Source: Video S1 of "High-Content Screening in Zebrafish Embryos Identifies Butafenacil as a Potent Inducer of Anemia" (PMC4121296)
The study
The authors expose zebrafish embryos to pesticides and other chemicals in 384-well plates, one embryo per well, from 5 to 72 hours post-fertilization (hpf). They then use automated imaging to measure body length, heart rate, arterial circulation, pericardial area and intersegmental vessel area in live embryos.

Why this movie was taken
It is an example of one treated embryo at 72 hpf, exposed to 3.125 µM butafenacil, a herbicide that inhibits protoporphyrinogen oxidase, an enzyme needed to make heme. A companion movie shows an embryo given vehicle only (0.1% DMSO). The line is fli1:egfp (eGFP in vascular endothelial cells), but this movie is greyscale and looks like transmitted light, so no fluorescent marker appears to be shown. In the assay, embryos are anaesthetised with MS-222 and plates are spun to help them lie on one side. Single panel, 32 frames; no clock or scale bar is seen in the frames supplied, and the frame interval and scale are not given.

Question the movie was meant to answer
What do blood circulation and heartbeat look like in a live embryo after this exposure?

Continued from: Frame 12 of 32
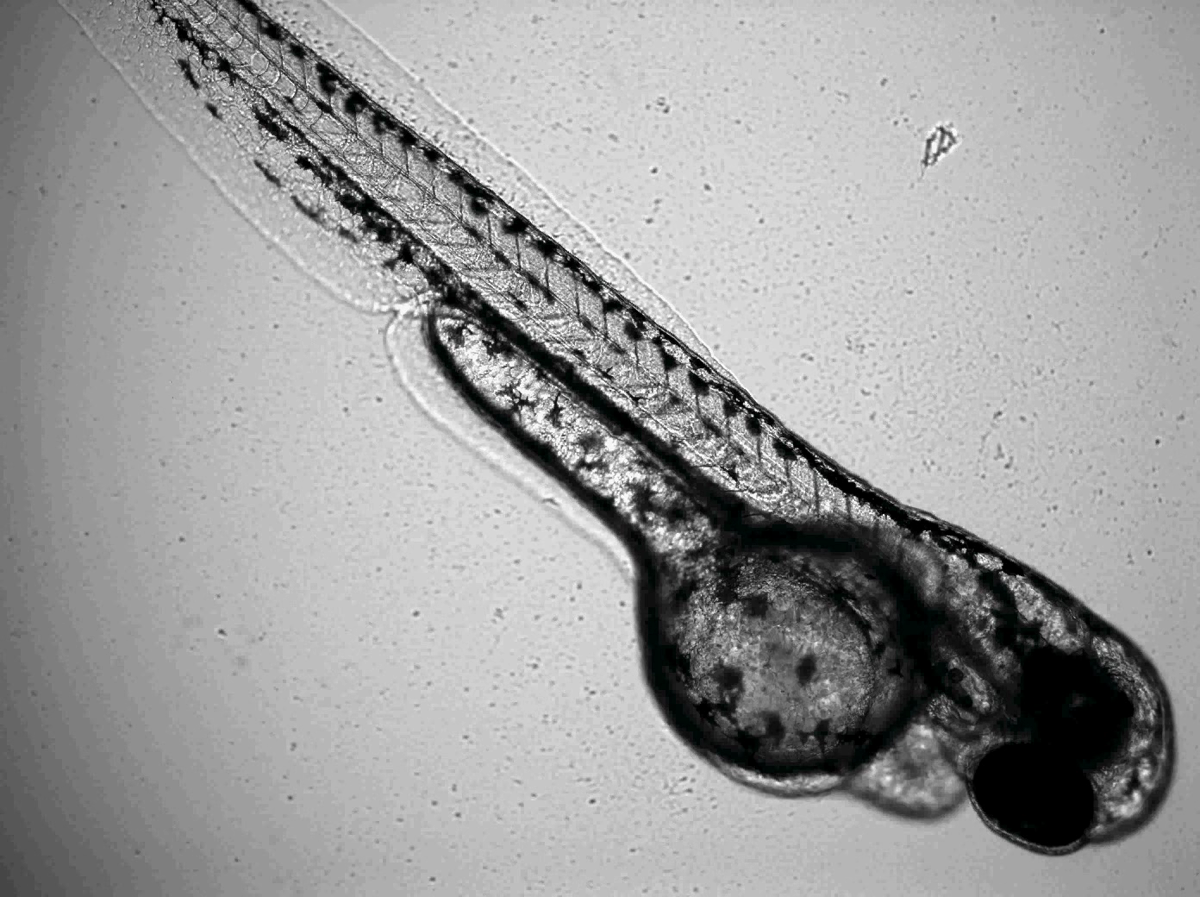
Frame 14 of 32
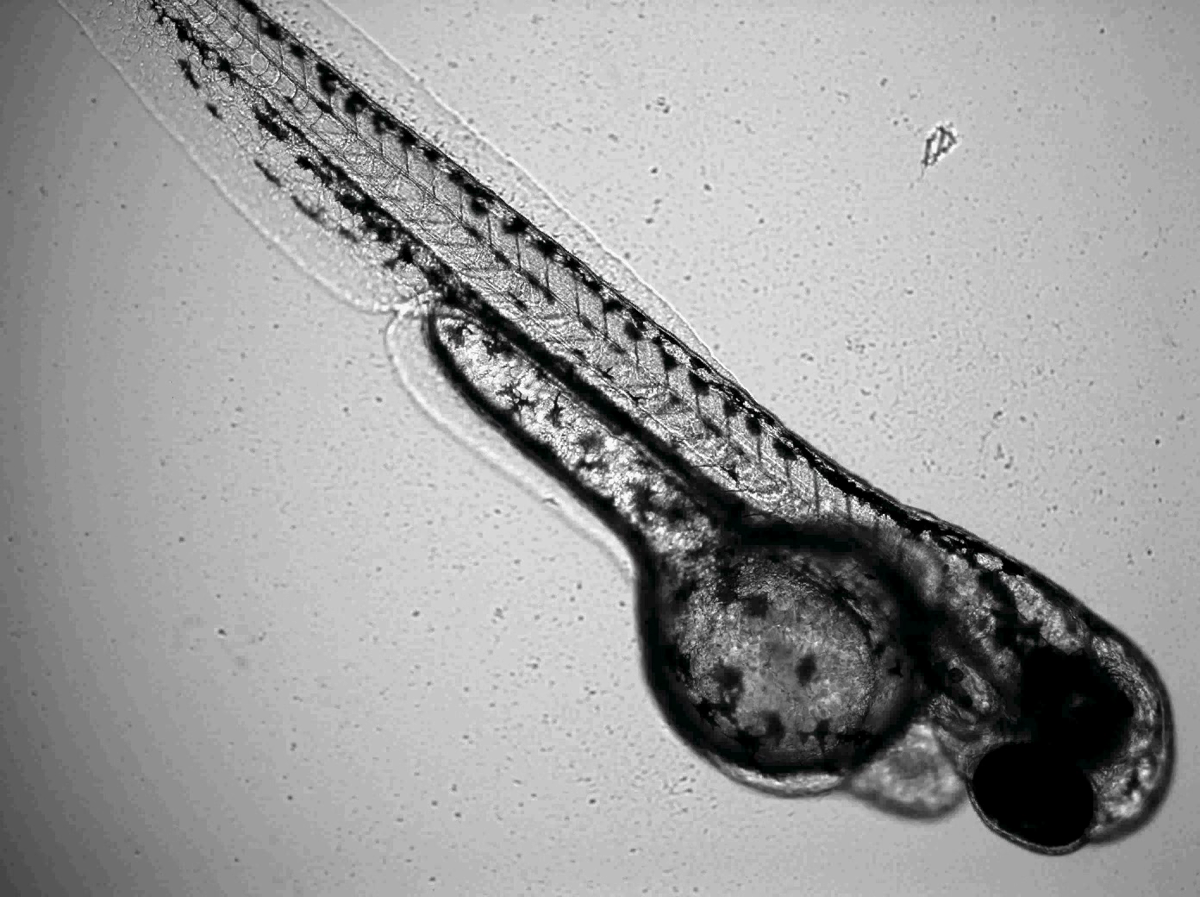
The heart has expanded its central grey region for the fourth time, so the myocardium is still cycling at the same spacing. The small core widens through an intermediate shape into a broad oval as bright tissue regathers beneath the yolk–head junction, matching frames 2, 6 and 10. In other work, zebrafish hearts beat about 140 to 180 times per minute (PMC7554775); four frames per beat would fit that only if frames are roughly 0.1 s apart, which is unknown here.

Speckled tissue at the yolk–head junction dims slightly and loses some sharpness, but it does not measurably change position. The heart or outflow tract probably disturbs it in this phase, either by a very small pull or by bending the light that reaches it.

About fifteen separate cells are now sharp along the tail aorta, and their groups move tailward by about three cell widths while keeping their order. Such slower, orderly drift fits the filling phase, when the ventricle is not ejecting and elastic arteries keep blood moving. Because the same groups can be followed between frames, the beat is less likely to be badly undersampled.

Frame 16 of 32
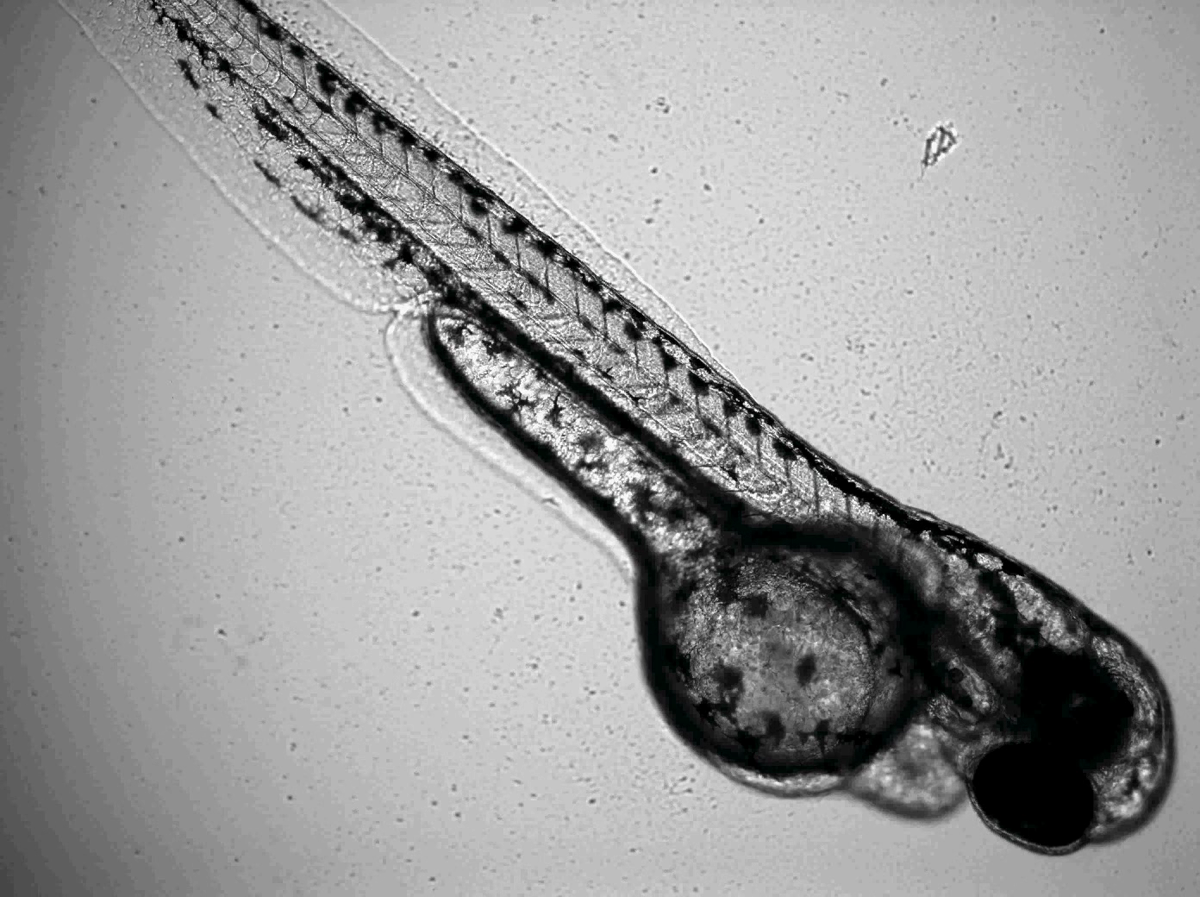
The heart completes its fourth recorded contraction of the grey chamber, as the broad oval of frame 14 first draws into a darker patch, then shrinks to a small core while bright tissue closes in from the yolk side. A paler grey zone again opens toward the yolk–head junction, consistent with the second chamber, probably the atrium, filling. The compact phase has recurred at frames 4, 8, 12 and 16 without obvious drift, so pacemaking looks steady, with the same sampling caveat.

The speckled tissue beside the junction brightens and sharpens again, which supports a tie to the beat, whether mechanical or optical.

The whole trunk also jogs very slightly in this frame, probably from a small muscle twitch or the arterial pulse, and this hides the moving cells at the compact phase. One frame earlier, separate cells were still visible in the aorta, and on the ventral yolk the venous strip keeps changing its grain. Blood cells are therefore still reaching the tail and returning to the heart, although they appear few.

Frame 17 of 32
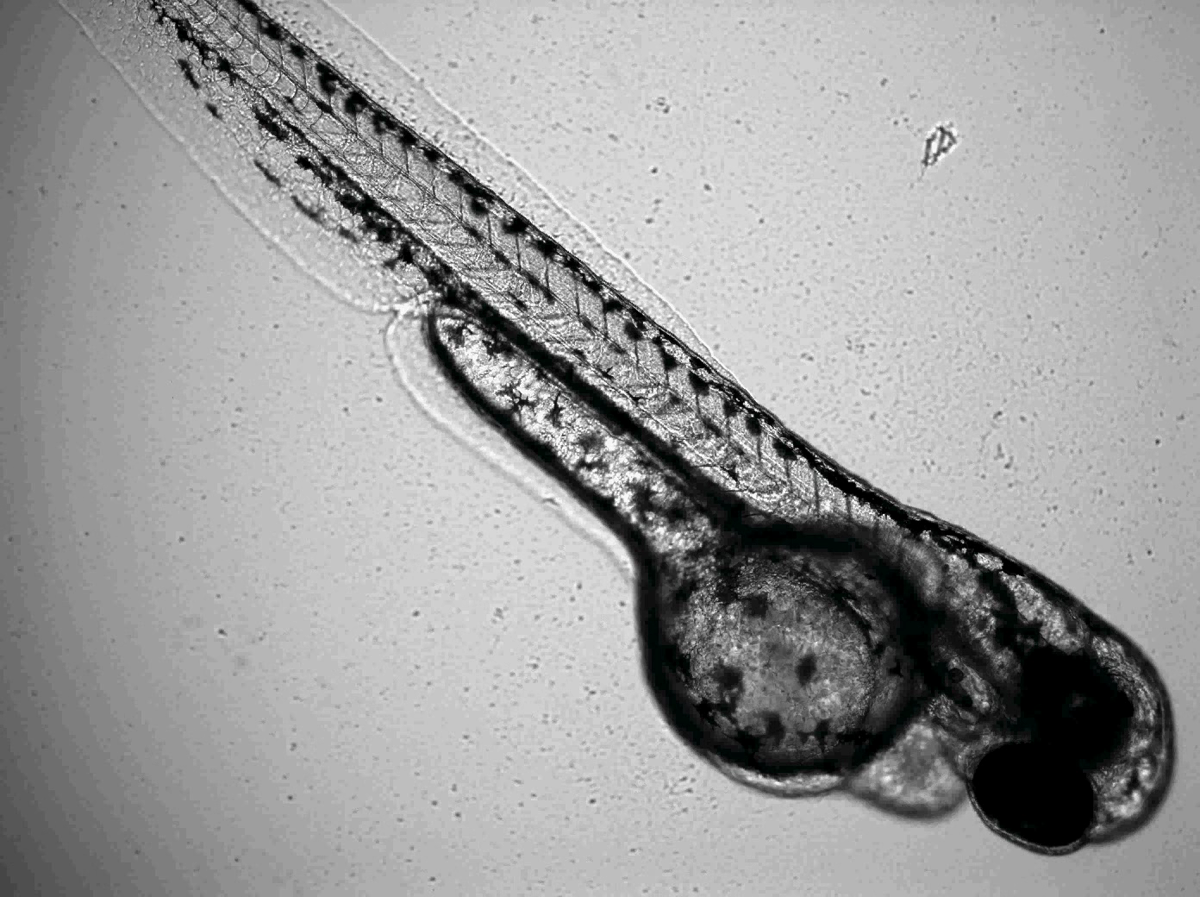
The heart has begun its next cycle: the compact core of frame 16 loosens and joins the paler grey zone above it, forming one elongated grey area that reaches toward the yolk–head junction. This resembles the arrangement in frame 1, sixteen frames earlier, so this in-between phase also seems to recur, as expected if excitation still spreads through the myocardium in the same order on each beat.

The grey area lengthens along one axis before it broadens. That could be the grey chamber starting to refill from its neighbour through the atrioventricular canal, but no valve or boundary separates the two zones here. One chamber rotating or lengthening as it relaxes would look similar, so my two-chamber exchange remains an inference.

The trunk is still again, and about ten separate cells stand out along the tail aorta, with a few more in the caudal vein. One or two lie near the dorsal side of the tail, where an intersegmental vessel joins the dorsal vessel, so at least one of these thin vessels is open. Red-cell transport therefore resumes its slower phase as the chamber starts to refill.

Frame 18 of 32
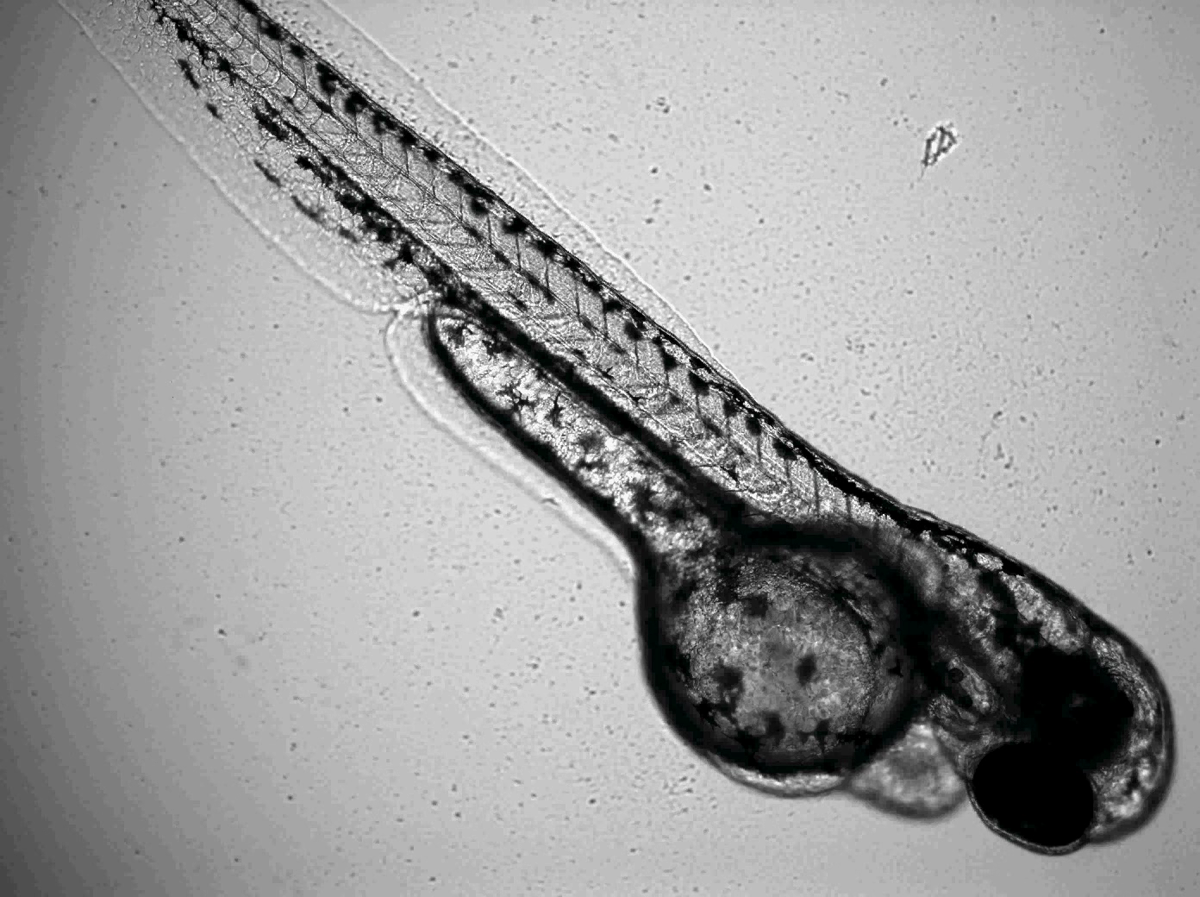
The heart re-expands its grey chamber for the fifth time, so the myocardium has held its four-frame spacing from frame 2 to frame 18 with no visible pause. The elongated grey area of frame 17 loses its extension toward the yolk-head junction and becomes a broad zone low in the sac, while a bright patch takes the vacated space. Loss above and gain below within one interval fits the upper chamber emptying into the lower one, probably atrium into ventricle, though a single chamber swinging through focus remains possible.

The speckled tissue beside the junction dims and softens again, as in frame 14, so this change is tied to the same phase of the beat.

I called the bright areas "tissue" too confidently: they could partly be pericardial fluid, or light refracted by curved chamber walls.

During this filling step, groups of cells in the tail aorta drift tailward by about three cell widths, and some fifteen are sharp enough to separate. The ventricle's earlier stroke is therefore still carrying blood down the artery, although the gaps between cells suggest a low cell content.

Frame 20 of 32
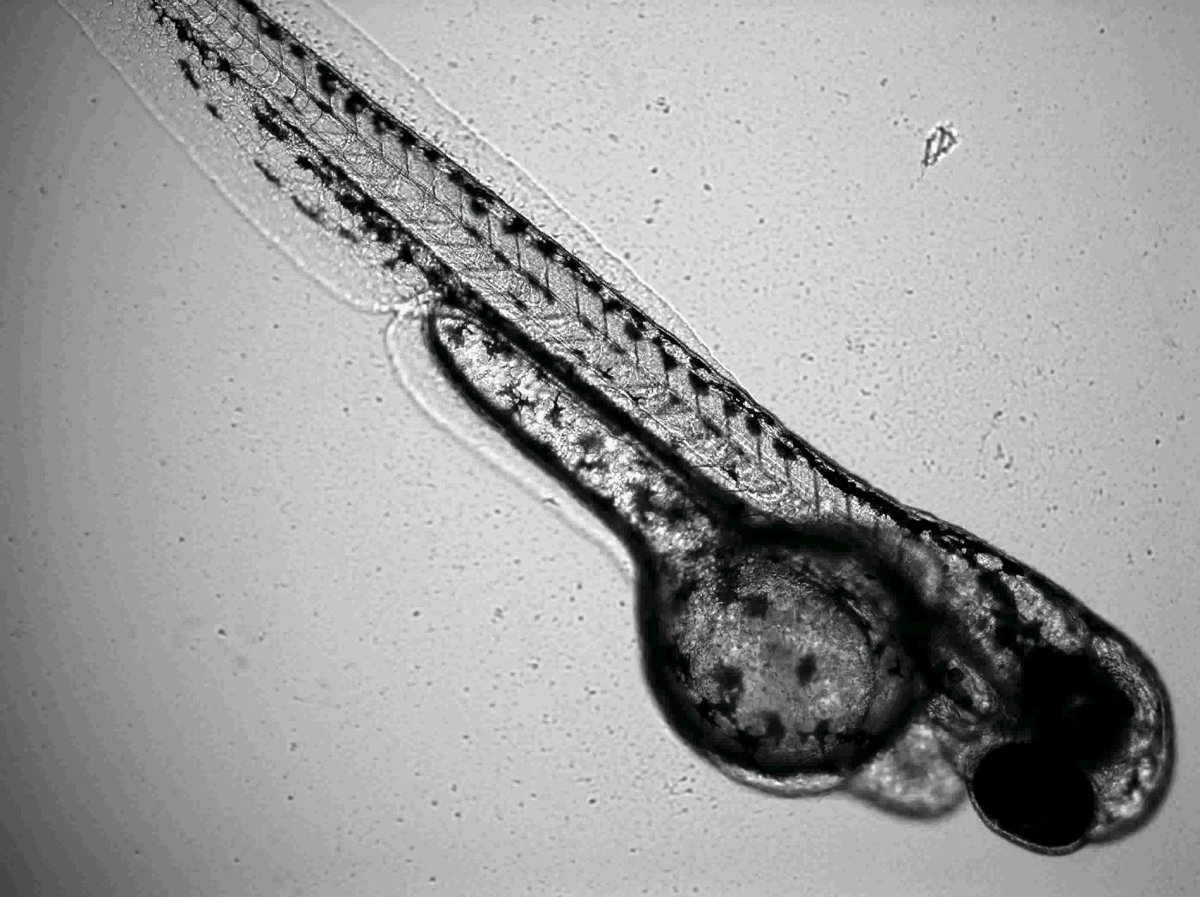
The heart empties its grey chamber for the fifth time, with the compact phase returning on the same four-frame spacing. The broad zone of frame 18 first draws into a darker, smaller patch, then shrinks to a small core, while a paler grey zone reopens above it toward the yolk–head junction. This fits the upper chamber refilling while the lower one ejects, though a heart swinging through focus could look similar.

The speckled tissue beside the junction brightens and sharpens again, so whatever dims it is released in this phase.

The contractions show no obvious weakening over five cycles, which fits cardiomyocytes still making enough ATP, probably with oxygen diffusing in from the water. A few beats are too short a test of endurance, however.

Sharp cells in the tail aorta again drop, from about ten to three, as the chamber empties, so the arterial pulse coincides with its contraction. In the caudal vein, by contrast, one cell has only crept a few cell widths headward since the movie began. It is probably rolling or adhering along the vein wall.

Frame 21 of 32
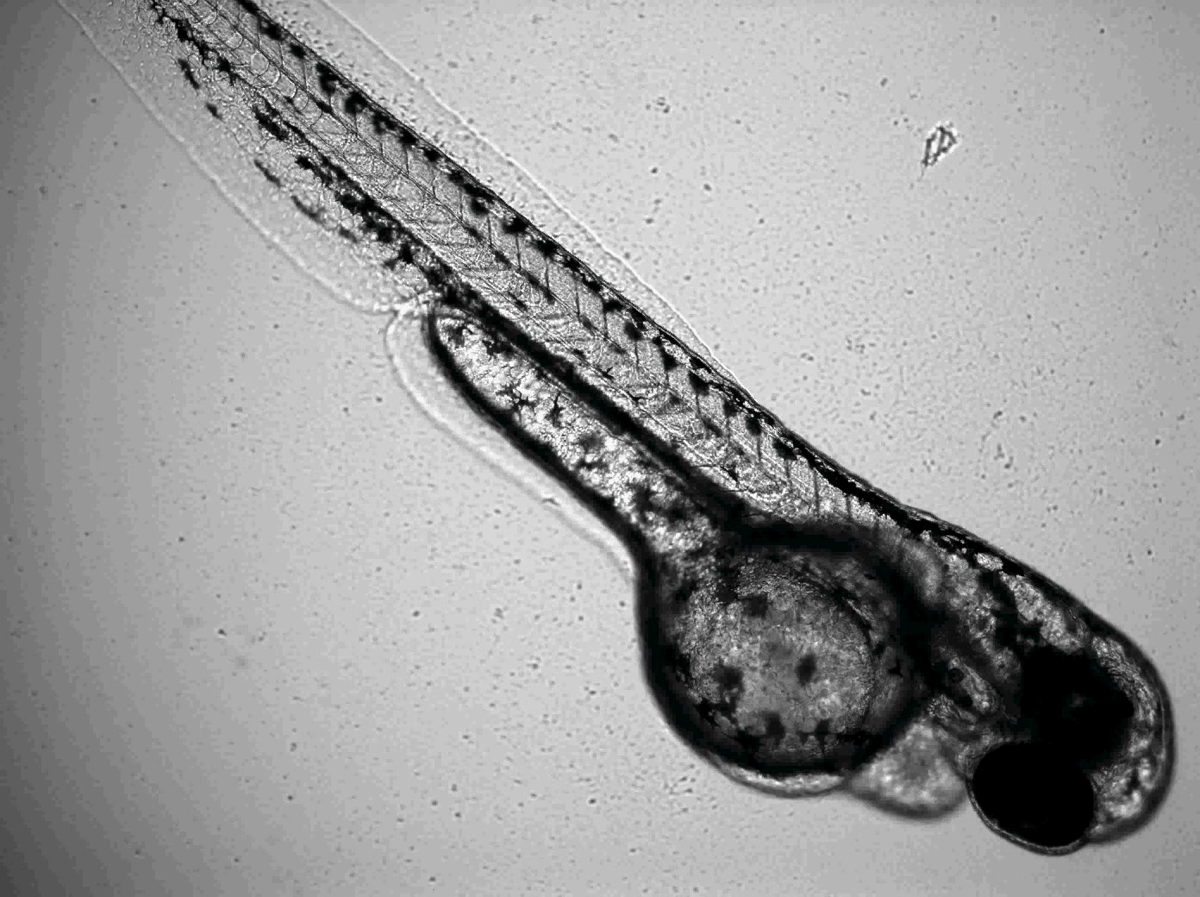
The heart starts another cycle, with the compact core of frame 20 loosening into a more even grey area that stretches toward the yolk–head junction, where the bright patch dims. The same in-between shape followed the compact phase at frame 17, so the myocardium is repeating the transition as well as its extremes.

The route out of the compact phase differs from the route in. The heart expands through this elongated shape, but on the way to frame 20 it passed through a darker, confined patch. A chamber rocking rigidly to and fro would retrace its shapes, so the loop favours regions contracting in sequence, as when excitation reaches the ventricle after the atrium, though twisting could also produce it.

The pulse has now eased, because about eleven separate cells are sharp along the tail aorta, against three at the compact phase. Such alternation between smeared and sharp cells repeats with the beat, as expected for pulsatile arterial flow driven by the ventricle. The ordered contraction is thus delivering blood cells, even if they look sparse.

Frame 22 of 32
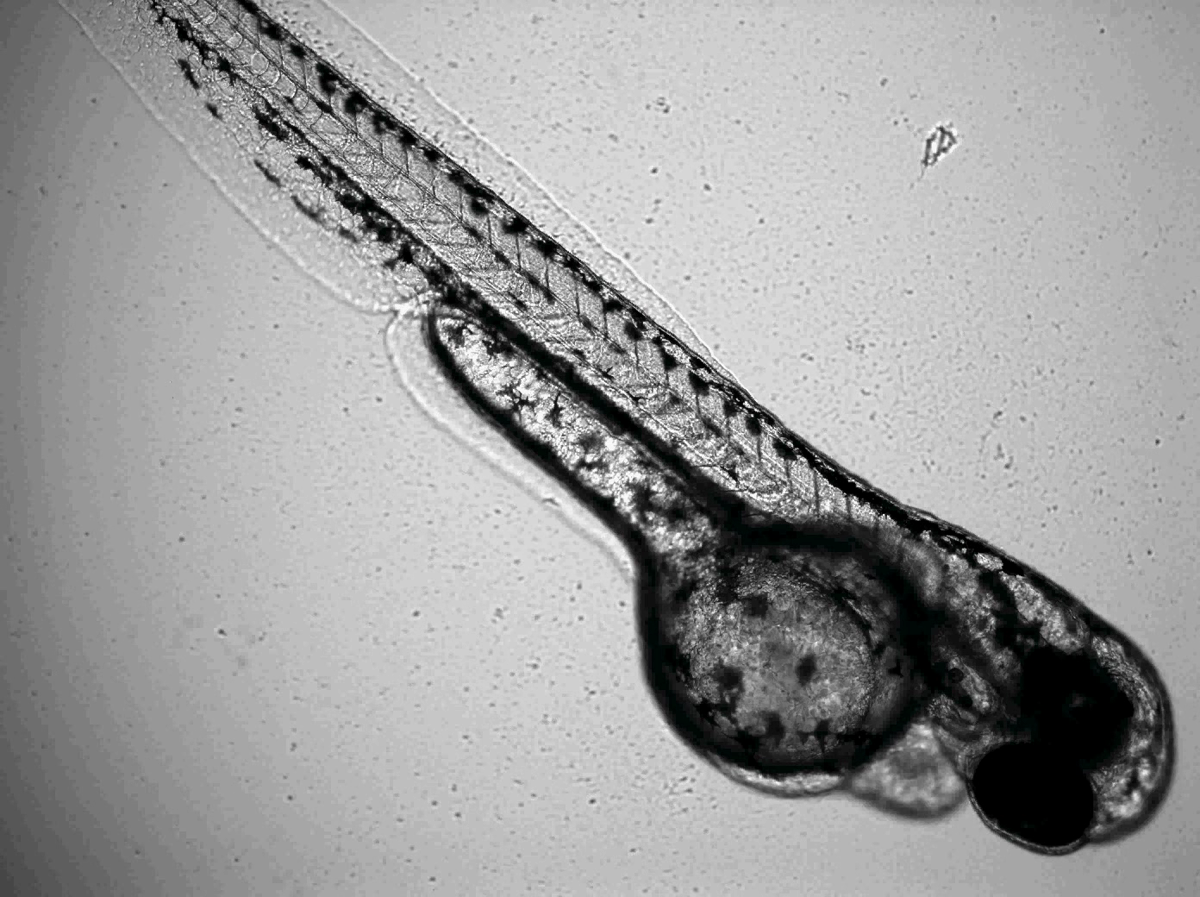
The heart completes its sixth expansion of the grey chamber, returning to the broad phase four frames after frame 18. The elongated grey area of frame 21 withdraws from the yolk–head junction and spreads sideways, while the space it leaves brightens. The myocardium has again taken the same route from compact through elongated to broad, which supports a repeatable sequence of regional contraction and relaxation.

The speckled tissue beside the junction dims again, and the tissue between the pericardium and eye shifts by a barely detectable amount. That second movement departs furthest at the compact phase and settles back as the grey chamber expands. It therefore fits tissue nudged by ventricular ejection and then recovering, which agrees with the grey chamber being the ventricle, although traction from another part of the heart is possible.

Downstream, the cells seen in frame 21 have moved tailward in order by about three cell widths, and about fifteen are now separable in the tail aorta. Arterial flow continues while the chamber fills, and the order of the cells shows true transport rather than flickering tissue.

